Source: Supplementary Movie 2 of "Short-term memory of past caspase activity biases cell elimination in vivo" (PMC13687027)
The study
The authors film the notum, a single-layer epithelium on the back of the thorax, in living Drosophila pupae. They track thousands of cells and ask how effector caspase activity relates to whether a cell dies or survives.

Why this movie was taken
It is a close-up of a single tracked cell, labelled "Dying cell", with its neighbours, in otherwise unperturbed tissue (movies of this genotype are listed as about 16 h after pupa formation). Left: skeletonised cell outlines, with the tracked cell filled white. Middle: E-cad::mKate (magenta), marking cell contours at the adherens junctions. Right: GC3Ai (green), a GFP-based effector caspase sensor driven by pnr-Gal4; activated sensor is stable, so the signal reflects accumulated activity. The yellow outline marks the tracked cell. Images are local z-projections; anterior is left. The printed clock runs from -120 to 30 min, about 5 min per frame; time zero is a reference point the authors set from the cell's apical area. Scale bar 5 µm.

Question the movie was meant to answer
How do the shape and the caspase sensor signal of the tracked cell change over time, compared with its neighbours?

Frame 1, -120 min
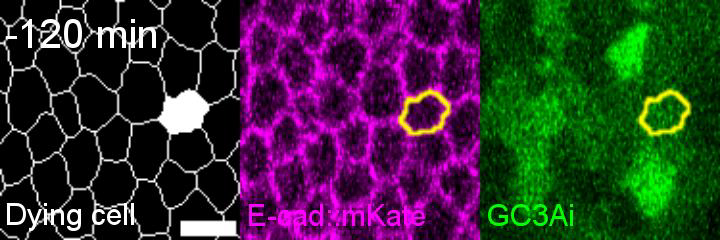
The pupal notum is a single-layer epithelium whose cells are joined at their apices by belts of E-cadherin adherens junctions, coupled to contractile actomyosin. Tension along these junctions gives the cells their polygonal outlines and keeps the sheet sealed. From other work, this tissue regularly loses cells by extrusion: a cell's apex constricts, neighbours close in beneath and around it, and effector caspases are usually needed (PMC9233712). Caspase activation does not always mean death, however, and this experiment asks how the two relate. When effector caspases cleave GC3Ai, it becomes fluorescent and stays so, recording activity built up over time rather than the instantaneous rate.

Two hours before the reference time, the tracked cell still looks like an integrated member of the sheet: E-cad::mKate surrounds it continuously, and its apex is polygonal, about 4 µm across and only modestly smaller than many neighbours. Its GC3Ai signal lies within the range of the cells it touches, so little caspase activity stands out. By contrast, two nearby cells are already much brighter. One is broad, with a near full-sized polygonal apex, which suggests past or ongoing activity without apical collapse; the brightest has an apex only about half the typical area. Uneven pnr-driven sensor expression could contribute to these differences. At this point, neither shape nor sensor clearly singles out the cell labelled as dying.

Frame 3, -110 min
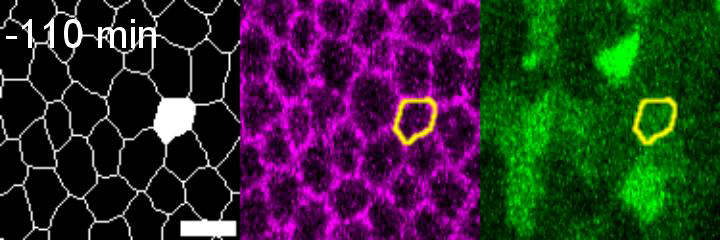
The tracked cell adjusts the shape of its apex but has not begun a clear collapse. Its outline goes from a broad, irregular polygon to a narrower one with straighter sides and a pointed corner between two neighbours. Most of this change happens in the first five minutes, and the same shape then largely persists. Its apical area may be slightly smaller, but the difference is close to what uncertainty in tracing faint junctions could produce. Shifting actomyosin tension along its own and its neighbours' junctions is a plausible cause, since neighbouring cells also adjust their contours while E-cad::mKate continues to join the sheet.

GC3Ai in the tracked cell stays near background, so the reshaping is not accompanied by detectable accumulation of caspase activity. The two brighter cells nearby keep their signal, as expected for a stable sensor, and no apical gap opens around them. Sensor brightness alone therefore still does not pick out the cell that will die.

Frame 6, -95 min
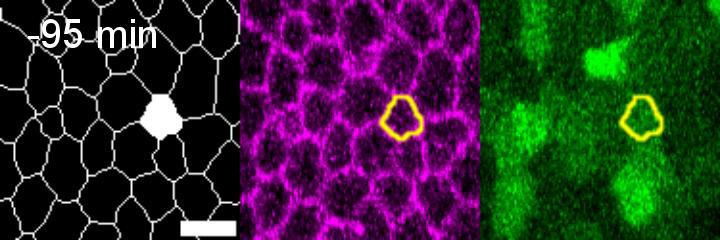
The tracked cell's apex is fluctuating rather than steadily constricting. It widens from about 12 to 15 µm², rounds up by -100 min, then pulls in to a smaller, more angular outline of about 11 µm² by -95 min, so the pointed corner noted earlier was transient. One inward step is too little to call the start of extrusion. Pulses of medial or junctional actomyosin, working against pulling neighbours, probably drive these changes; in this tissue, myosin pulses accompany transient shrinking of the apical perimeter (PMC9233712). E-cad::mKate still links the cells. GC3Ai in the tracked cell is only marginally above the surrounding cells, too little to call caspase activation.

The clearer constriction is in cells nearby. The neighbour lying between the tracked cell and the broad bright cell loses about a quarter of its apical area. The brightest cell draws its sensor signal into a more compact mass beneath an apex of about 5 µm², a quarter smaller than at -110 min, so it may be constricting. More anteriorly, a narrow GC3Ai-positive cell loses about a third of its apex, mostly in the last five minutes. All three carry sensor signal at or above that of the tracked cell, which makes early caspase-linked constriction plausible, although tracing error is appreciable for such small outlines.

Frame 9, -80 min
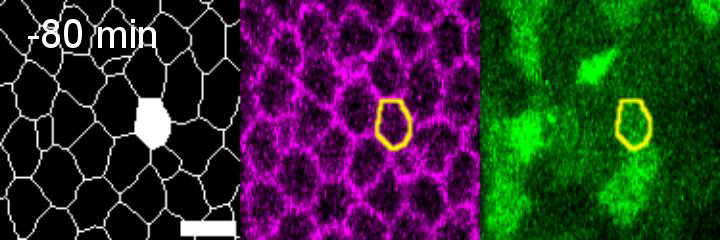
The tracked cell relaxes from its brief pinch and lengthens instead of collapsing. Its apex narrows along the anterior-posterior axis but extends across it, mostly by -90 min, so its area stays between about 10 and 12 µm². The narrowing at -95 min was therefore another fluctuation, not the start of extrusion. Unequal tension from its neighbours probably reshapes it, while E-cad::mKate still surrounds it. Its GC3Ai signal now edges above all the surrounding cells except one, the first hint that effector caspase activity is accumulating while the apex is open. The step is small, so the onset remains tentative.

The exception is the adjoining neighbour between the tracked cell and the broad bright cell. Its apex shrinks by roughly a third to about 6 µm² while its own GC3Ai climbs, so caspase activation and constriction now advance together right beside the tracked cell. The brightest cell keeps its compact GC3Ai mass beneath a very small, flattened apex of about 3 µm² with dense E-cad::mKate around it, consistent with junctions crowding together as an apex closes. More anteriorly, the narrow GC3Ai-positive cell brightens further over an apex of only about 4 µm². Further caspase activation is the likeliest reason, but constriction or projection could also concentrate the signal.

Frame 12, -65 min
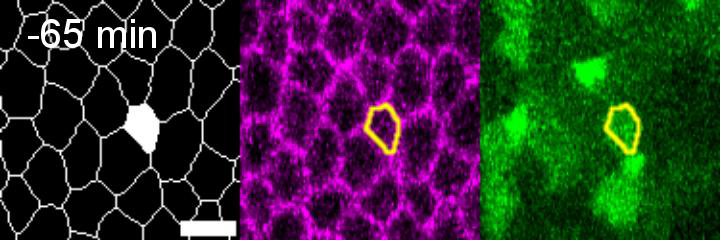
The tissue completes two nearby extrusions, with a third far advanced, while the tracked cell stays in the sheet. The adjoining neighbour shrinks from about 6 µm² to a speck by -70 min as its GC3Ai intensifies, and has no apical outline by -65. The brightest cell also loses its tiny apex by -65. The narrow anterior cell's traced outline drops out at -70 min, but E-cad::mKate still appears to ring a small apex there, so its exact closure time is uncertain. E-cad::mKate shows no gap, so surrounding cells probably pull together and form new junctions as each apex closes. GC3Ai persists at all three sites, as expected if the cell bodies remain beneath the surface.

The tracked cell broadens at -70 min, then tapers toward the vanished neighbour. Local closure probably pulls it into that shape, and its area of about 10 µm² is a little below its earlier values without a sharp constriction. Its GC3Ai fluctuates but by -65 min is clearly above the cells touching it, so effector caspase activity is probably accumulating while its apex remains open. The broad bright cell, which stands one junction away across the closed site, keeps its signal and its full-sized apex, so brightness alone does not mark a cell for loss.

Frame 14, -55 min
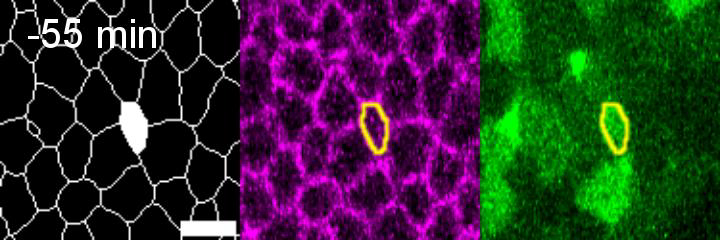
The tracked cell is accumulating effector caspase activity while it is squeezed, but it is not yet clearly committed to extrusion. By -55 min its GC3Ai is roughly twice as bright as the surviving cells around it and approaches that of the broad bright cell. Because those surrounding cells stay steady, a general brightening of the tissue cannot explain the rise.

Its apex first lengthens away from the anterior-posterior axis with little area change, then its flanks pull in by -55 min, leaving a slender polygon of about 9 µm², roughly a third below its average in the first half hour. Neighbours on either side probably squeeze it as they rearrange around the recently closed site, and some slow shrinkage may already belong to its own decline. E-cad::mKate remains continuous.

The brightest cell's GC3Ai mass shrinks and rounds up, mostly by -60 min, with no apex reappearing above it, consistent with an extruded body compacting or leaving the imaged depth. By contrast, the broad GC3Ai-positive cell, one junction away from the tracked cell, keeps a full-sized polygonal apex throughout, so it remains in the sheet despite accumulated signal. At the anterior site a tiny outline, real or a segmentation artefact, is traced at -55 min over persisting GC3Ai, so closure there may still be finishing.

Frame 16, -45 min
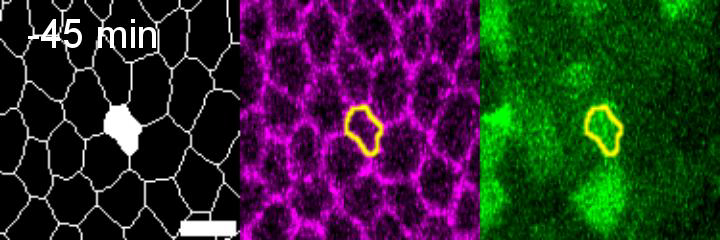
The tracked cell relaxes again rather than continuing toward extrusion, so the pinch at -55 min was largely reversible even though caspase activity has already built up. Its GC3Ai holds at roughly twice the level of the surviving cells that touch it, with no further rise over these ten minutes. Its apex shortens and widens along the anterior-posterior axis, mostly by -50 min, and by -45 min has regained about 10 µm², still short of its size in the first half hour. One lower flank bows inward where a neighbour probably presses on it, and E-cad::mKate still surrounds it. Contractile pulses in this cell and its neighbours probably trade off, with nothing yet holding each constriction in place. A sensor level well above the surroundings is therefore not enough, by itself, to start immediate collapse.

One junction away, the broad GC3Ai-positive cell keeps a full-sized polygonal apex. The previously extruded bright cell's compact signal fades stepwise to a faint, diffuse patch. Because the activated sensor is stable, this more likely reflects the body sinking out of the imaged depth, fragmenting or being engulfed than caspases switching off. The tiny anterior outline is gone by -50 min with GC3Ai persisting nearby, consistent with late closure there, or with a segmentation artefact.

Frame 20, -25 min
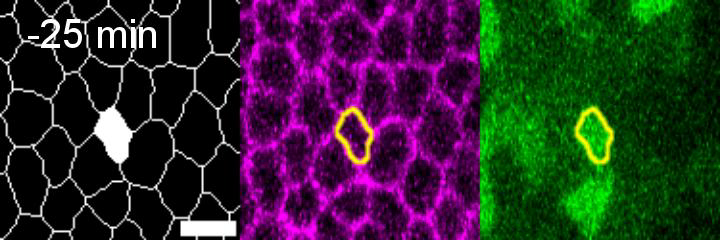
The tracked cell carries raised but steady caspase-sensor signal while its apex stays open. Its GC3Ai fluctuates around a plateau, roughly twice that of the surviving cells touching it, from -45 to -25 min. Since the activated sensor is stable, a plateau suggests that little new activity is being added, or that new cleavage is balanced by sensor turnover. Meanwhile its apex widens briefly at -35 min, then becomes a slightly longer, tapered polygon of about 11 µm², marginally larger than at the start of the interval. E-cad::mKate still surrounds it, so the caspase activity has not visibly disrupted its junctions or produced sustained constriction.

The broad bright cell one junction away keeps strong GC3Ai, but its signal narrows and its traced apex drops by about a quarter, to roughly 11 µm², and looks more triangular by -25 min. That could be early constriction, or just reshaping as neighbours press on it. The compact anterior GC3Ai patch is lost by -40 min and the faint remnant of the extruded cell also fades, probably because those bodies left the imaged depth or were engulfed.

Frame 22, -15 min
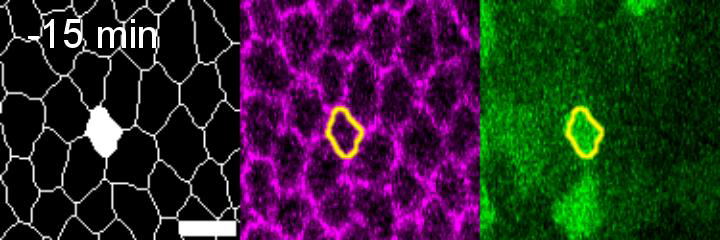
The tracked cell holds its accumulated caspase signal while its apex stays open. GC3Ai within its outline remains at about twice the level of the surviving cells around it, with no clear change across this interval. It moves with the cell as the tissue shifts anteriorly and fills the outline, which favours signal from the cell itself over light from deeper bodies.

The apex shortens and broadens at -20 min, then narrows again by -15. Its area ends only slightly smaller, at about 10 µm², so sustained constriction has not begun. Pulls from its own and its neighbours' actomyosin probably still dominate its shape, and E-cad::mKate still outlines the cells around it. The sensor has therefore been raised for more than half an hour without triggering collapse.

The broad bright cell keeps its strong GC3Ai and an apex that does not shrink further, which weakens the suggestion of early constriction there. The two flanking cells still meet at the short junction that has separated it from the tracked cell since the intervening neighbour was lost.

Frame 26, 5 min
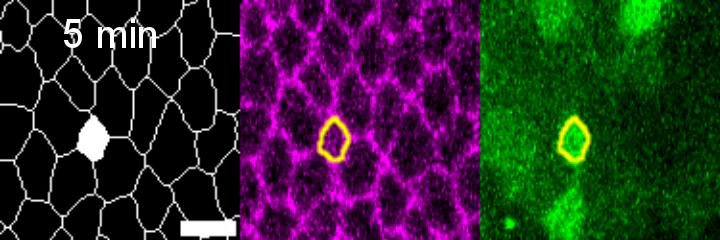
The tracked cell shows a second rise in caspase signal and then begins to constrict, in that order. After holding nearly steady for about 40 min, GC3Ai inside its outline climbs from -10 min and by about 0 min matches or passes the broad bright cell. The signal fills the cell's contour and moves with it. Since this is a stable, cumulative sensor, the renewed rise suggests fresh effector caspase activity rather than a slow residue of the earlier phase.

The apex only fluctuates until 0 min, between about 10 and 12 µm², then loses nearly 30% of its area in five minutes, shortening along both axes. That sudden inward step fits the authors' zero marking the start of constriction, although earlier pinches reversed. Contractility has not necessarily risen: in this tissue, apical constriction starts without a change in actomyosin, as effector caspases cause loss of a medial apical microtubule mesh (PMC9233712). That is a plausible cause here, but neither was imaged. E-cad::mKate still joins the cell to its neighbours without a gap.

The broad bright cell keeps strong GC3Ai and a polygonal apex, so accumulated signal alone does not set when a cell constricts.

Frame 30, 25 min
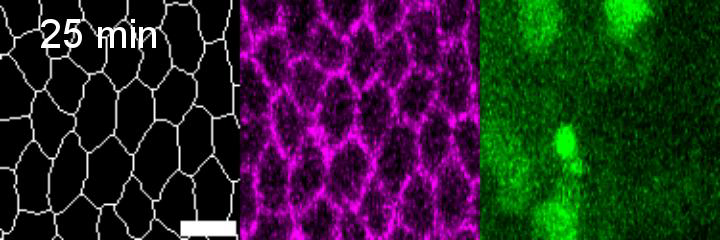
The tracked cell completes its extrusion: this time its apex keeps constricting, unlike the earlier pinches that relaxed. The apex narrows through 10 and 15 min, bowing inward between its corners, and by 20 min has roughly half its 5 min area, about 4.5 µm². It then loses its outline by 25 min, although segmentation could miss a tiny remnant. In this tissue an actomyosin ring, in the dying cell and then its neighbours, gathers in about the last 10 min of extrusion and helps finish closure (PMC9233712), so it probably acts at this stage; it was not imaged. The neighbours now meet at a short junction where the cell stood, with dense E-cad::mKate and no gap, so the sheet stays sealed.

GC3Ai intensifies as the apex shrinks, nearing the top of the display range by 10 min, and spreads a little beyond the apical outline at 15 and 20 min, as if the body were moving beneath the junctions. At 25 min it forms a bright mass about 2 µm across with a small satellite. The cell body therefore probably persists below the junctions, rounding up and perhaps fragmenting. Crowding of the sensor as well as further caspase activity may explain the brightening.

The broad bright cell still has strong GC3Ai and an open apex, so it outlasts a cell that lit up later.

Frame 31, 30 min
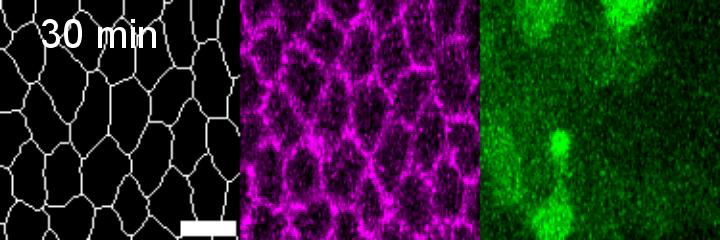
The neighbours keep the site sealed, and the extruded cell's remains round up beneath them. No apical outline reappears for the tracked cell, which supports completed extrusion. The cells that closed in still meet along a short junction, where dense E-cad::mKate persists as a broad patch. That patch probably contains remodelled new junctions, perhaps with some of the lost cell's crowded junctional material.

The GC3Ai mass becomes smaller and rounder, and its satellite fades to a thin, faint tail. The mass shifts anteriorly with the sheet above, so the body probably remains just below or held by neighbours. The lost signal more likely reflects compaction, sinking or engulfment than caspases switching off. Fragmentation is possible but not shown.

The broad bright cell keeps strong GC3Ai and an open apex to the end. In this field, then, caspase activity rose well before the tracked cell's final constriction, yet strong accumulated activity present from the start did not remove the broad cell over the same period.

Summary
The notum is a sealed epithelium held together by E-cadherin junctions. It can lose a cell by constricting that cell's apex while neighbours close in. At first the tracked cell's GC3Ai lies within the range of the cells it touches. It edges above the surviving ones from about -90 min, reaches roughly twice their level by -55 min, holds there until about -15 min, then rises again. Its apex repeatedly narrows and relaxes, drifting from about 13 to 10 µm² by -65 min and dipping to 9 at -55. Between about -80 and -50 min three nearby GC3Ai-positive cells lose their apices, one of them touching the tracked cell; the anterior one's exact closure time is uncertain. The tracked apex stays open until 0 min, shrinks through 20 min and has no outline by 25 min. Neighbours meet over the site with no E-cad::mKate gap, and a compact GC3Ai body remains at 30 min, probably below the junctions. In this tissue, constriction starts as caspases cause microtubule loss, and an actomyosin ring forms only late (PMC9233712); neither was imaged here. A strongly GC3Ai-positive cell one junction away keeps an open apex to the end.

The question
The tracked cell's apex fluctuates with a slow, modest early loss of area, shows no further net loss from -55 to 0 min, then constricts from about 12 µm² and disappears within about 25 min (0, 5, 20, 25 min). Its GC3Ai rises first: tentatively from about -90 min, clearly by -65 to -55 min, then again from about -10 min, becoming a compact bright mass at 25 and 30 min. The surviving cells it touches stay dim and steady with open apices, while the broad bright cell nearby is bright from the start and remains (-45, -15, 30 min). The movie answers the descriptive question clearly for the order: sensor rise precedes constriction by about an hour. It answers only partly for exact caspase onset, because the early signal fluctuates and the sensor may lag. One cell cannot show that caspases caused the extrusion.

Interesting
First, the tracked cell holds a raised signal for about 40 min with an open apex, and the broad bright cell holds a similar or stronger one for the whole movie. A renewed rise precedes constriction in the tracked cell only, so the rate of activation, or a cell's size and surroundings, may matter more than accumulated signal. I am confident of the persistence but not the reason; uneven sensor expression could contribute. A co-expressed reference fluorophore, longer tracking and graded optogenetic caspase activation would test it.

Second, the apex pinches and relaxes both before the clear sensor rise (-95 min) and after it (-55 min), then closes without relaxing. In this tissue a given myosin pulse deforms the cell more once extrusion begins (PMC9233712), so caspases may make ordinary pulses irreversible by removing microtubules. Applying this to this cell is speculative, and some pinches are near segmentation error. Imaging microtubules and myosin with GC3Ai, with and without p35 to block effector caspases, would test it.

Third, an adjoining cell and two others nearby leave while the tracked cell's sensor is rising, about an hour before it constricts. Dying cells can activate the pro-survival ERK signal in neighbours (cited in PMC10323232), which could delay a primed cell; equally, earlier losses could deform it, or the patch could simply be prone to dying, since GC3Ai in the authors' whole-notum movie is concentrated along the midline and posterior. Confidence is low from one field. Spatial statistics over many extrusions, and laser-induced or optogenetic removal of single cells with GC3Ai and ERK reporters in neighbours, would separate these.

